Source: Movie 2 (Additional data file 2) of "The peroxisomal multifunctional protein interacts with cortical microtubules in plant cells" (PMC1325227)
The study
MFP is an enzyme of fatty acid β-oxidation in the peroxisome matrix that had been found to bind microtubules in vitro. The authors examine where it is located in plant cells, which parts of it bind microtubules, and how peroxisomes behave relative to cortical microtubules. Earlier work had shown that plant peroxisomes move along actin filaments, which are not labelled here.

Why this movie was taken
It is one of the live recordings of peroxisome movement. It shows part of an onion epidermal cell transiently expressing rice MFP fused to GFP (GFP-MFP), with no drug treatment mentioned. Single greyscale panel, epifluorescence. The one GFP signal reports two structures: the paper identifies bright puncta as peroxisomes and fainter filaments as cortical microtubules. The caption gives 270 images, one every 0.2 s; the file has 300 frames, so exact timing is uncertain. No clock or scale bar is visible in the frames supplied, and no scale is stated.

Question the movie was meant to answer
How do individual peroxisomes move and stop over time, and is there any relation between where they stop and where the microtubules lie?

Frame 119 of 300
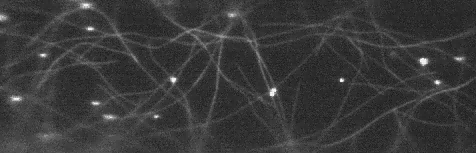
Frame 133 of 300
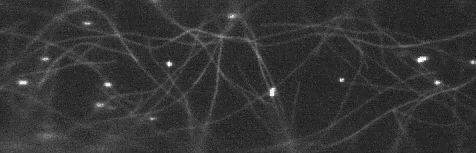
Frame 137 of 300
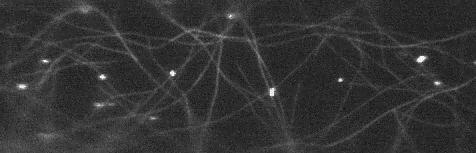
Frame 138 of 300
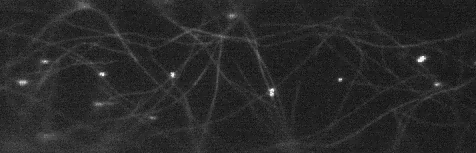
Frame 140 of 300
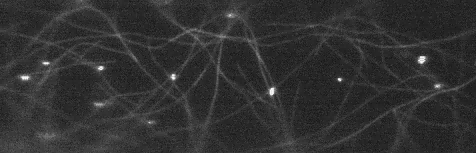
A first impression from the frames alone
Several long-parked peroxisomes loosen and shift the same way at nearly the same time while the microtubules stay put. The small peroxisome above the thick bundle holds almost one position through frame 137, then sits nearer the bundle and looks dimmer from about 138-140 onward. In the same window the large peroxisome begins a slow drift toward the bundle. The small one low in the left half, nearly still since frame 1, starts slipping downward and outward and is barely visible by 154. The bundle and long strand keep their places, and the isolated peroxisome does not follow, so this is not stage drift. Notes treat every organelle as independent. A shared cause is possible: a pulse of subcortical flow, an ER or actin rearrangement, or a brief change in motor or tether state such as a calcium transient. The low-left one may begin to slip a few frames early, so the synchrony is approximate.

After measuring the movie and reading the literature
Three parked peroxisomes shift together by chance
Three of eight tracked resting peroxisomes in one onion cell really do shift within about nine frames of each other, but this is no more coincidence than chance gives, while a thin microtubule end beside one of them moves at almost the same moment.

What could not be tested comes first. There is no calcium, actin or ER label, so a shared cause cannot be seen directly, and my common-motion test is weak for an event shared by only three peroxisomes.

All three named peroxisomes do shift. Tracking shows the small one above the thick bundle stepping down about 3 px at frames 137-140, then relaxing halfway. The low-left one starts one frame later, drops about 7 px by 142, pauses, and slides out of focus. The large one turns at 139-142 but drops only at 145-146. So 2 of 3 onsets match closely and the third is about eight frames late. Three other long-parked peroxisomes make no matching step.

Shuffling each track in time gives equal or stronger common motion of the six parked peroxisomes in 99% of trials, and as many simultaneous steps in 73%. The common-direction test finds an injected 3.5 px step shared by four or six, but usually not by three. Against my reading, the small and low-left ones start within a frame although far apart, and all three move downward. I keep about 10% for a shared cause and about 80% for coincidence of independent releases.

Registration excludes stage drift. Illumination fell about 20% exactly at 138-139, which explains most of the apparent dimming. Control widths and microtubule contrast argue against a focus change.

The statement that microtubules stay put needs correcting in one place. The thick bundle is still, but beside the small peroxisome a thin filament end moves down about 3 px. The change persists in a tight box that avoids both peroxisomes, r=0.65 between odd and even frames, against about 0 in eight control regions. Most of it occurs at 138, though it may begin at 136. That is one event. A mechanical link is inference. It is not general: none of four low-left steps shows such a change; 6 of 22 steps overall exceed the no-step threshold, as do 14 of 45 in Movie 1, but peroxisome halos can produce this score.

The source paper (Figures 6, 1 and 3) already reports stop-and-go motion, oscillation and frequent contact with microtubules, but neither synchrony nor a co-moving filament end. PMC13680970 found that ER boosting does not drive a general flow and that peroxisome boosting mostly leaves other organelles unaffected; PMC3402901 notes pausing at microtubules. What remains new is a single local co-displacement, worth repeating with actin and ER labels before any claim.

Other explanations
1. Shared cell-wide cause (flow, calcium, actin or ER rearrangement), about 10%. For: the one-frame match of 2 of 3, same downward sense, and no power for three. Against: large one about 8 frames late, 3 of 6 parked immobile, no common-mode excess. Not directly testable.
2. Stage, focus or timing artefact, about 4%. For: the illumination dip falls exactly at 138-139; 300 frames against 270 in the legend. Against: registration <0.1 px, stable widths of control peroxisomes and microtubule contrast; median interframe motion at 137-141 ordinary at 0.6-0.9 px. Dips at 114-118 and 273 had no matching steps in these three.
3. Local linkage on the right joining the small and large peroxisomes, about 6% as the account of the grouping. For: both lie near the same filament crossing, and the surroundings also change at the large one's steps at 147 and 164 (r 0.28 each, no-step 95th percentile 0.18), though its own halo may cause that. Against: about 8 frames' lag; does not explain the low-left one.

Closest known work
Nearest: PMC1325227 (source, opened, main text read). Same: independent pausing and release near microtubules, in this movie. Differs: no timing between peroxisomes, no co-moving filament end.
PMC13680970 (opened, passages): tests indirect coupling between plant organelles; peroxisome Boosters had mostly no effect on other organelles, and ER Boosters affected Golgi and peroxisomes specifically, arguing against general flow. Differs: population motility, not single events.
PMC3402901 (opened, passages): review citing Hamada et al. 2012 that peroxisomes and other organelles pause at cortical microtubules; Hamada itself not opened.
PMC13012880 (opened, passages): simultaneous organelle imaging every 250 ms, very heterogeneous motility; I saw no synchronous release in the passages returned.
Left as new: only the single case of a peroxisome step with a neighbouring microtubule-end displacement. The literature search (8 queries, open-access titles and abstracts) is too narrow to call it unreported.

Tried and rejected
Stage drift, duplicate frames, dropped-time jump, lamp flicker as a cause of motion, focus shift. Automated clustering: a check also tracked filament crossings, and a check missed its injected control at 3 of 3 levels in the main movie and in Movie 1, and 2 of 3 in Movie 3; not relied on. Coincidence counts in a check had no positive control; not relied on. Surroundings-change test at steps: main movie 6 of 22 steps above the no-step 95th percentile (small 1/1, large 2/4, low-left 0/4, iso 1/5, top 2/8), Movie 1 14 of 45. Both exceed the 5% expected, but a moving peroxisome's own halo can raise the score, so this is not evidence of general coupling.

